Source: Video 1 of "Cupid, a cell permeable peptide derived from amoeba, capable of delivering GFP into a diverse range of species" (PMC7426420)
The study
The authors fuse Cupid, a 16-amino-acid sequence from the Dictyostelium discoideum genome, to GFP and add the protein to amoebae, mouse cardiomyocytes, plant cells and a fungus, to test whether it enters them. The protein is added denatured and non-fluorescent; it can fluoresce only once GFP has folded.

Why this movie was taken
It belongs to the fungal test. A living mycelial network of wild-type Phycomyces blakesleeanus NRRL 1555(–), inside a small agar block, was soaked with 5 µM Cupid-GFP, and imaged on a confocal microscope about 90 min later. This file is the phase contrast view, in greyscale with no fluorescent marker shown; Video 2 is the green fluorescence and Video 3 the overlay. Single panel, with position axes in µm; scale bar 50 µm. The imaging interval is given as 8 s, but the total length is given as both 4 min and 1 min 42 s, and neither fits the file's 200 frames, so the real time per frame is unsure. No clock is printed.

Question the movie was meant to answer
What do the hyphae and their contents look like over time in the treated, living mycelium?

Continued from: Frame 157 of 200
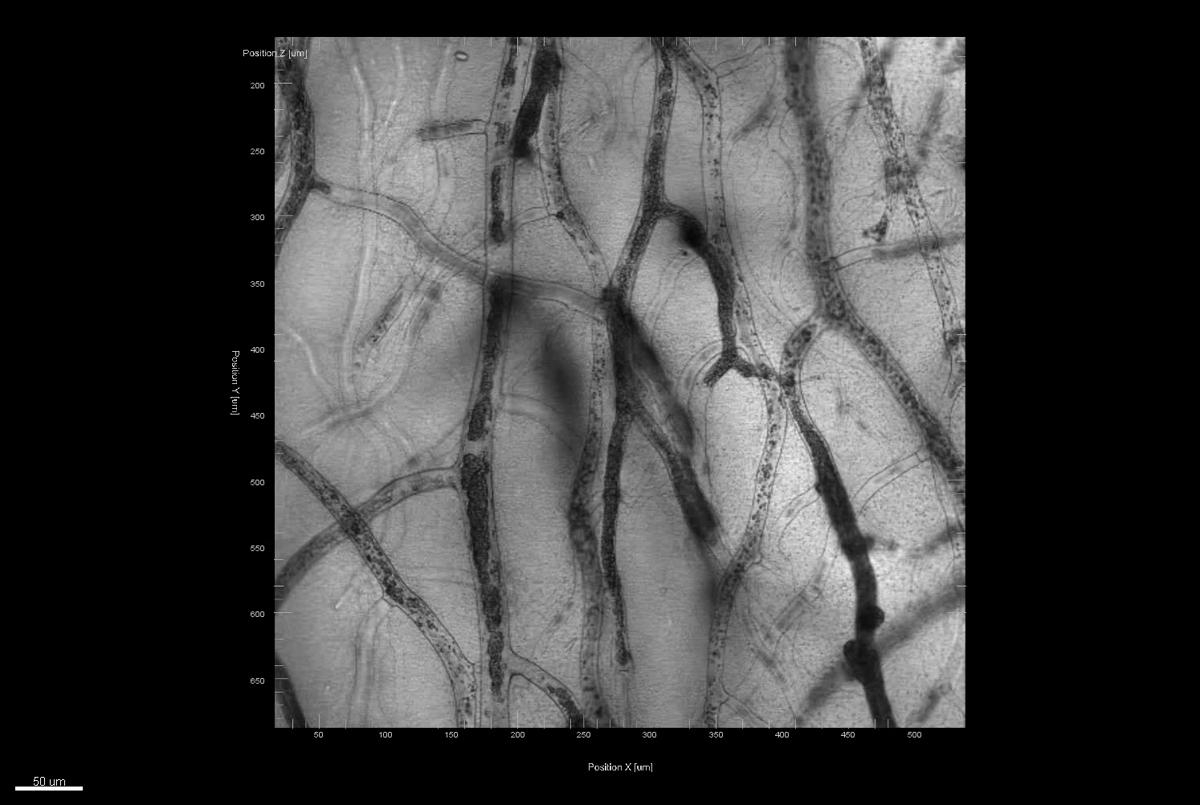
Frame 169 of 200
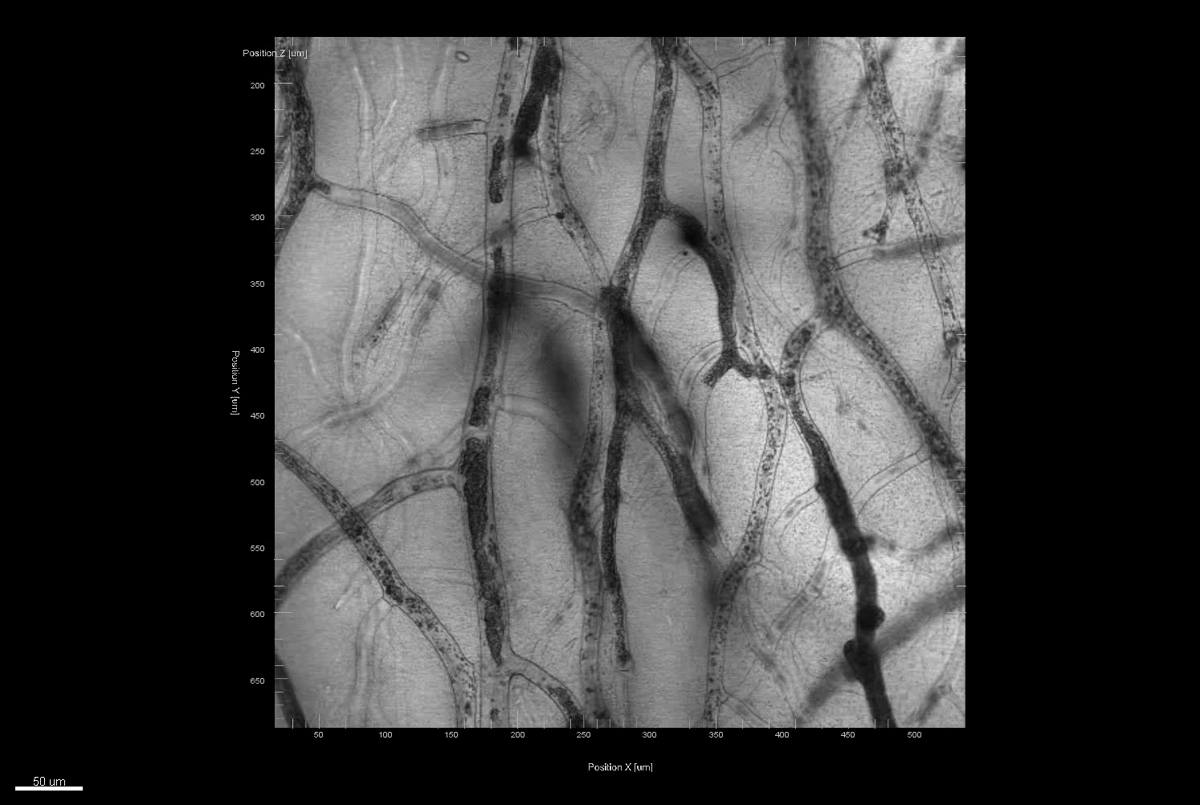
The wide hypha keeps moving its masses the same way, and the first column now emerges beyond the crossing hypha as a narrow front, roughly 20 µm past it. This confirms that the lumen stays open beneath the crossing and that a column slowed upstream can thin and pass on.

Behind it, the second packet is compressed: its front advances only about 12 µm through the upper branch mouth, while its rear advances about 25 µm, leaving mostly clear lumen by the lower branch. This repeats the first column's behaviour, so persistent local drag seems likelier than a peculiarity of one mass. The clear gap between them still measures about 10 µm, so it continues to travel as a coherent slug or vacuole.

Past the crossing, the spindle advances about 20 µm at its front and nearly 30 µm at its tail, becoming more compact. A small clump appears behind it: this is not a piece pinched off its tail but the counter-moving clump, which has now passed the spindle and carries on back to meet the emerging column, where it can no longer be followed. The central hypha's granular end remains in place.

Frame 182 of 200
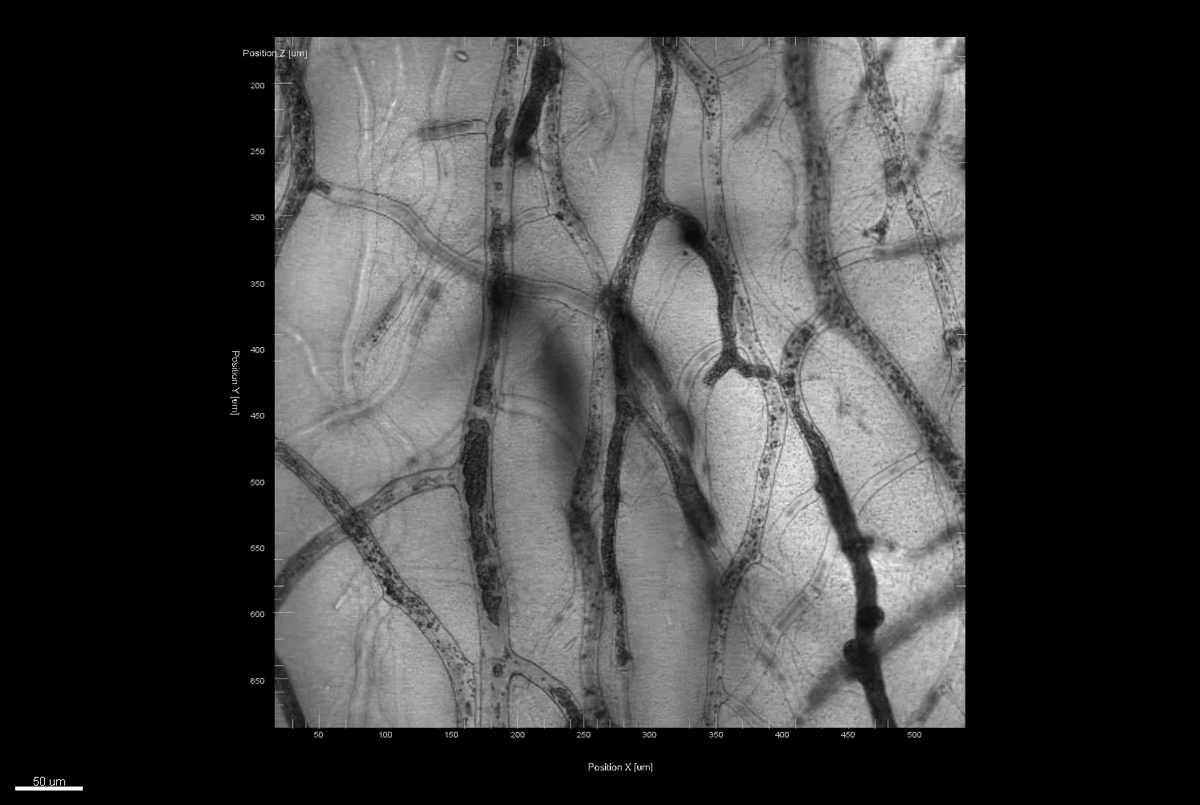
The wide hypha keeps streaming the same way, and the upper branch mouth now acts on its two deliveries in opposite ways: the first column is drawn out while the second packet is squeezed. The column's narrow front advances roughly 30 µm beyond the crossing but its tail only about 10 µm. The packet's rear advances nearly 30 µm and its front about 15 µm, into the short clear gap, which narrows slightly but still separates the masses. Soft material thus slows and shortens on entering the junction, then stretches as it leaves, probably because flow is slower in the widened lumen and wall drag adds to this.

Past the crossing, the spindle travels about 25 µm with little change in length, so faster transport there need not keep stretching each mass. Behind the packet, the lumen by the lower branch holds only small granules, leaving another mostly watery or vacuolar stretch. The central hypha's granular end remains in place.

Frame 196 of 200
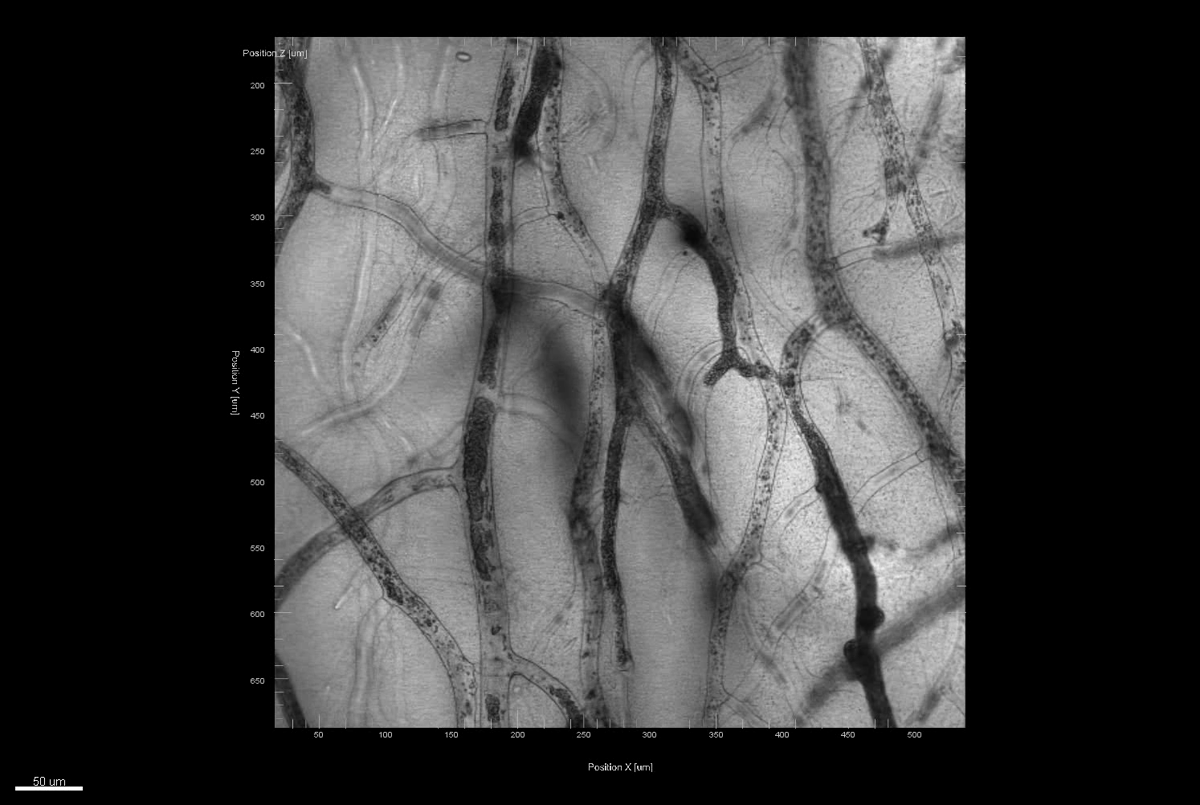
The wide hypha keeps streaming the same way, and the upper branch mouth still compresses the packet entering it while the column ahead is drawn out. The packet's rear advances about 35 µm but its front only about 15 µm, whereas the column's tail moves about 15 µm and its thinned front runs at least 30 µm farther past the crossing. The clear gap of roughly 10 µm persists between them, so it still behaves like a coherent watery slug or vacuole.

Behind the packet, a small clump keeps pace with its rear through clear lumen, and another dense clump appears beyond the lower branch mouth, perhaps a further delivery starting. The spindle advances about 30 µm past the stub branch.

The central hypha's granular end has not moved throughout. The mycelium thus sustains bulk transport in some hyphae and not visibly in others; whether these contents carry folded Cupid-GFP needs the fluorescence view.

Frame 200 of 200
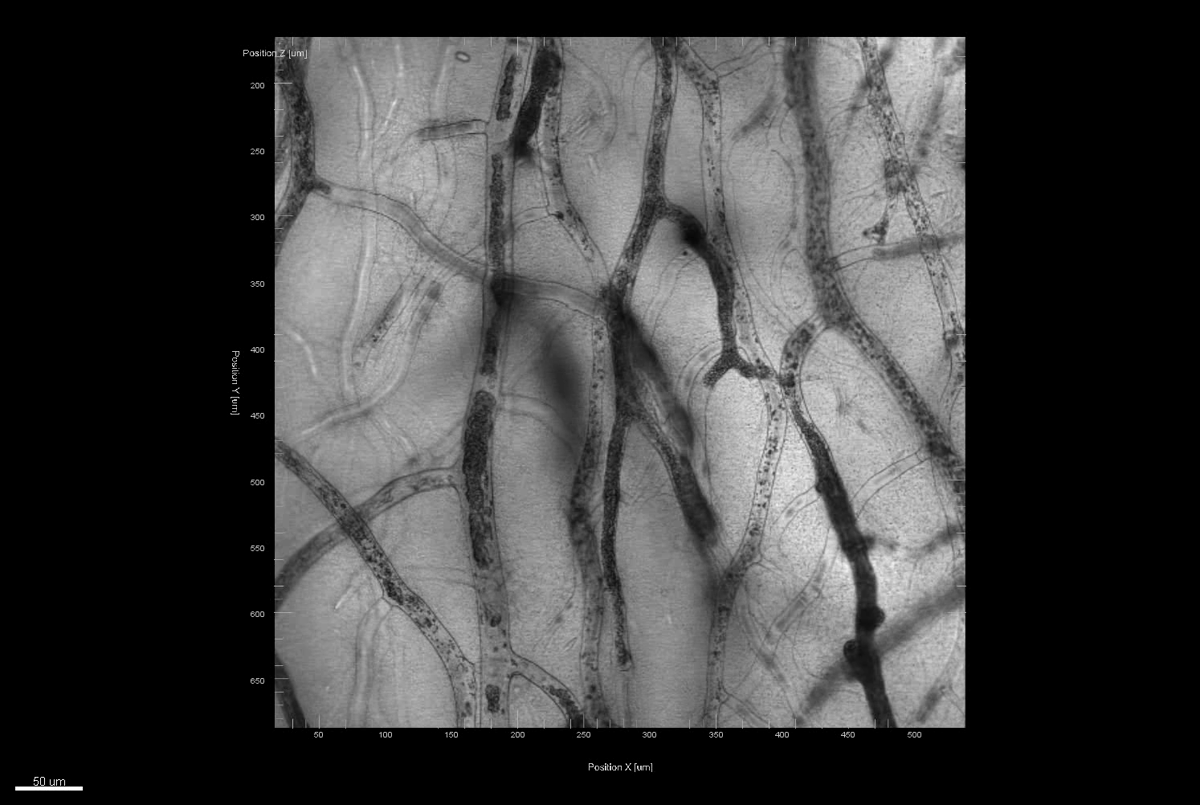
The wide hypha is still moving its dense masses in the same direction when the movie ends, with no sign of stopping or reversing. Over this short interval the second packet's front, the first column's tail and the dense clump beyond the lower branch mouth each advance only about 5–8 µm, and the clear gap at the upper branch mouth persists. The small clump behind the packet moves about 6 µm, in step with them. Past the crossing, the spindle moves roughly 8–10 µm, so contents still travel somewhat faster downstream of the junction.

The central hypha's granular end remains fixed, and its dense neighbours show no clear net transport. This treated mycelium therefore still supports sustained but uneven transport. What pushes the large masses is unresolved: a pressure difference, even a distant leak, could do it. The small granules that ran against them through the movie could not be carried by that same flow, so active, probably motor-driven transport also continues. That is good evidence of living cytoplasm, though not of undamaged physiology, and it does not show protein entry.

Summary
*Phycomyces* hyphae normally form a branching coenocyte whose shared cytoplasm can be moved by pressure-driven flow and by motors. In this treated mycelium, one wide hypha carries large dense masses in a single direction from frame 1 to frame 200 while small granules and clumps, mostly along one wall, travel the opposite way past them. Its walls and junctions stay put. Real times are unknown, so I give frames.

The masses are soft and separated by clear stretches. They advance about 1.5–2 µm per frame along most of the tube but only about 1 µm per frame at the upper branch mouth; the counter-moving granules cover about 2.5–3.5 µm per frame. The first long column nears the mouth by frame 39, shortens from about 120 to 90 µm between frames 56 and 93, and is stretched by frames 113–127. Its tail clears the mouth by frame 144. A second packet then enters behind a short clear gap and is compressed from frame 157 to frame 200, while the first column thins past the crossing hypha.

Traffic in both directions within one lumen rules out a single pressure-driven flow as the whole explanation. The granules probably move on motors; the masses could be driven by pressure or by the cytoskeleton, with local drag. A granule-filled hypha on the far side of the network also moves its contents, far more slowly, at up to about 0.4 µm per frame. The central hypha's granular end stays fixed, and its dense neighbours show no clear net transport.

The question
This movie answers the question partly. It clearly shows hyphae with apparently intact walls and very uneven contents (frame 1), and sustained two-way transport in one wide hypha (masses at frames 1, 39, 82, 144 and 200; a counter-moving clump from frame 113 to frame 127, and another meeting and passing the spindle-shaped mass from frame 144 to frame 169). The activity is uneven: another hypha creeps, and the central hypha's granular end does not move.

Opposed traffic is good evidence that the cytoplasm is alive, since a leak would carry everything one way, but without an untreated control no effect of Cupid-GFP can be judged. True speeds cannot be given. Protein entry and GFP folding cannot be seen here. In the paper's fluorescence view the clear stretches of this hypha are brighter than the dense masses and move with them, so the signal is inside the tube. Dense material may block light, though, and autofluorescence needs a control.

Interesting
1. The wide hypha runs two-way traffic: dense masses go one way and small granules go the other along the wall (for example frames 113–127 and 130–169). Motors on cytoskeletal tracks, or a streaming layer of wall cytoplasm driven by them, could do this. I am confident of the opposite directions, not of the motors. Actin and microtubule inhibitors would separate motor transport from pressure-driven flow.

2. The upper branch mouth shortens two successive masses as they enter and stretches the first as it leaves (frames 56–127 and 157–200), while the lower branch mouth has no such visible effect. Slower flow in the widened lumen, wall drag or yielding tethers could do this. I am fairly sure the effect is local. Tracking fine granules would map flow. One clear gap of about 10 µm persists between the two masses from frame 144 to frame 200; it could be a large vacuole or a watery slug, which a vacuolar membrane dye would tell apart.

3. The central hypha's granular end stays fixed throughout, close to a streaming hypha. A septum, a gelled plug or dead contents could hold it; I am sure only that it is stationary. Cell-wall and viability dyes, or photobleaching a diffusible cytosolic marker, would distinguish these.

